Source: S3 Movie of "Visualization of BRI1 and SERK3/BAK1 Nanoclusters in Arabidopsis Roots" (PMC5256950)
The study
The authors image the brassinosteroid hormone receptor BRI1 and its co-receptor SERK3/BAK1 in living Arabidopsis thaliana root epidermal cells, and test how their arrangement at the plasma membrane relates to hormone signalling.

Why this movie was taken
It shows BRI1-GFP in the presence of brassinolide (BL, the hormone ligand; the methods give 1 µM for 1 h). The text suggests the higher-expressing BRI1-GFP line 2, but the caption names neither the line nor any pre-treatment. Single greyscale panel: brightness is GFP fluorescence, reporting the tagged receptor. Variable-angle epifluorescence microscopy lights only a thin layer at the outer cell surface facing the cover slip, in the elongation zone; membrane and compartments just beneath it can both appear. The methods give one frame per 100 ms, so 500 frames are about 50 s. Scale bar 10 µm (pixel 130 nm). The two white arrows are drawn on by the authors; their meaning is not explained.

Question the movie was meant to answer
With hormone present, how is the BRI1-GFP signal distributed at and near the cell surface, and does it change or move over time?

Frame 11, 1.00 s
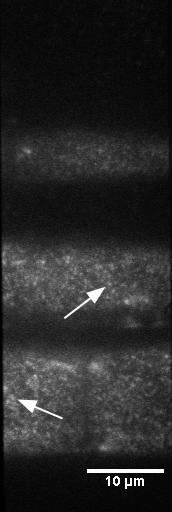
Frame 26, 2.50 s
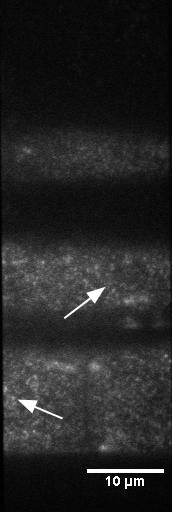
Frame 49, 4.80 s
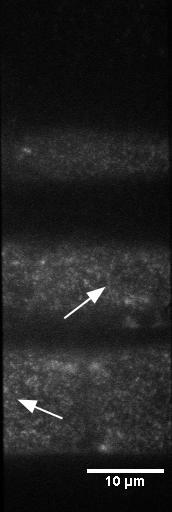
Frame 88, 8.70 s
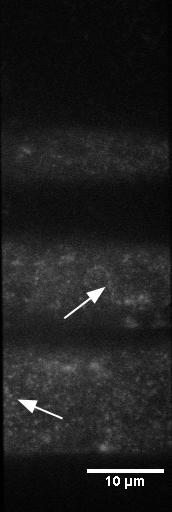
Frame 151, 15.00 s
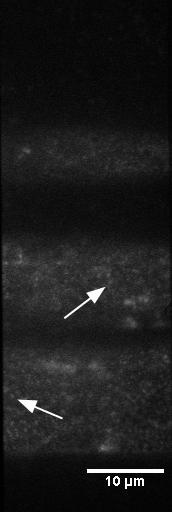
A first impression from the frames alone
BRI1-GFP outlines a stationary ring about 3 µm wide that forms, fills with grains, empties again and disappears. Seen: a thin granular rim round a dimmer interior is recognisable from about 5 s and clearest at 7-9 s. Grains occupy the interior at 10-12 s, an arched rim returns at 13-15 s, and the outline is lost by about 18-20 s. The ring neither travels nor closes inward. Known: one endosome or clathrin pit is far smaller. Inference: the receptor may decorate endosomes docked round a rounded organelle pressed against the cortex, border a membrane-cortex contact, or lie on a dome of plasma membrane lifted out of the lit layer. The last would be a structural change of the surface and not a receptor pattern. The authors' arrow points here, so they may have noticed it.

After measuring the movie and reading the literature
Receptor spots form a lasting incomplete arc
At one place in one hormone-treated root cell, fluorescent receptor spots line up in an open arc about 3 micrometres across, but it is not shown to be a ring that forms, fills, empties and vanishes, and it may be an ordinary or chance alignment of spots.

The claim that this is a distinct structure needs three things: a closed ring, a second marker and a repeat. None is available. The lower rim is under the authors' arrow, the movie has one channel, and there is 1 site in 1 cell.

What is seen is an arc. BRI1-GFP spots lie along a curve centred near (97,280), about 3.2 µm across, clearest around frames 76-97. None of 36 block-shuffled versions of its own cell file matched it. Wider tests were less kind. When every arc orientation is searched and scores are scaled by contrast, equal or stronger arcs occur in this movie and in 3 of 4 other receptor movies, including one without hormone. Many of those sit on edges, blobs or a few bright spots and look less even, but that is a judgement by eye. Shuffled spots from the lower file also matched the score.

The described life cycle is mostly unsupported. Part of the rim is there at frame 1: 1.25 relative to local background, against 1.35 at its best and 1.19 from frame 181. In raw grey values the rim only declines, so there is a modest relative gain and no absolute one. The interior varies about as much as ordinary discs, so filling and emptying is not shown; nor is it dark enough to suggest a lifted dome. Disappearance is mixed. Several rim sectors dim together near 17 s, more steeply than at 99 % of 300 control sites, which favours some common cause; yet one rim spot lasts to about frame 250 and overall correlation between sectors is ordinary. Spot persistence inside the arc is typical for the movie. There was no drift or focus change.

The best-supported reading is an alignment of ordinary, nearly immobile receptor spots, standing out as the surround bleaches and individual spots brighten and fade. Whether they line up by chance or along a hidden track is untested. The nearest paper I opened, PMC5383397, reports BRI1-GFP clusters often aligned in pearl chains coinciding with actin, with some clusters appearing or disappearing, in leaf and cotyledon cells. Only the curvature, in one instance, is left as new. Against an actin cause in roots, the source authors saw no change in cluster distribution with Latrunculin B.

A rounded body under the membrane, bordered by receptor compartments, stays possible because of the joint dimming and the local shuffle test. The source paper describes the clusters and endosomal compartments but, in the text and figures looked at, no arc or ring and no meaning for the arrow. Imaging with plastid, ER, actin and membrane markers, without the overlay, would settle it. Interest is low.

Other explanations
1. Receptor or endosomes bordering a rounded body under the membrane. For: joint dimming near 17 s, shape. Against: interior not clearly dark (0.95-1.05 against 1.02-1.11 outside), no movement, no marker, closure hidden. About 0.17.
2. Cortical ER polygon carrying some BRI1-GFP. For: ER meshes in S1 score up to 0.37. Against: no connected network elsewhere in S3; grains static while the paper calls ER mobile. About 0.06.
3. Dome of membrane leaving the lit layer. Predicts a dark interior and changing radius; neither seen. About 0.04.
4. Arrow or compression artefact alone. Rim pixels below about 10 degrees abut the arrow tip and are unreliable, but the arc runs far beyond it and changes while the arrow does not. About 0.03.

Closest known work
PMC5383397 (opened): nearest. BRI1-GFP clusters about 372 nm wide, rather immobile, 'often aligned in pearl chain-like structures' that often coincide with actin; some suddenly appear or disappear. Same: receptor, VAEM, aligned near-static spots. Differs: leaf or cotyledon epidermis, and no micrometre arc in the passages read. What is left as new: only the curvature, in one instance.
PMC5256950 (source, opened): BRI1 nanoclusters and endosomal compartments in these root cells; no arc.
PMC3219692 (opened): VAEM optics, PHOT1/CLC spots; no ring in passages found.
PMC5401915 (opened): root TIRF endocytosis foci, lifetimes about 11-17 s; no ring in passages found.
PMC4593956, PMC4719081 (search entries only, not opened): plastids; untested leads.

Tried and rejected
Radial profile with a thin arrow mask was contaminated near the arrow; redone with upper arc only. First ring scan gave no output; rewritten. My earlier claim that the arc exceeds all other receptor movies used one orientation and unscaled scores; withdrawn after a check. My earlier emphasis on asynchronous fading was softened after a check showed unusual joint dimming. Fill/empty cycle: not above control discs. Drift, focus, repeated frames: rejected. No similar arc seen at the lower arrow or at S2's arrows. Literature searches for cortical rings, organelle shadows and endosome rings returned nothing closer. Cannot be run: second-colour markers, and the region under the arrow.

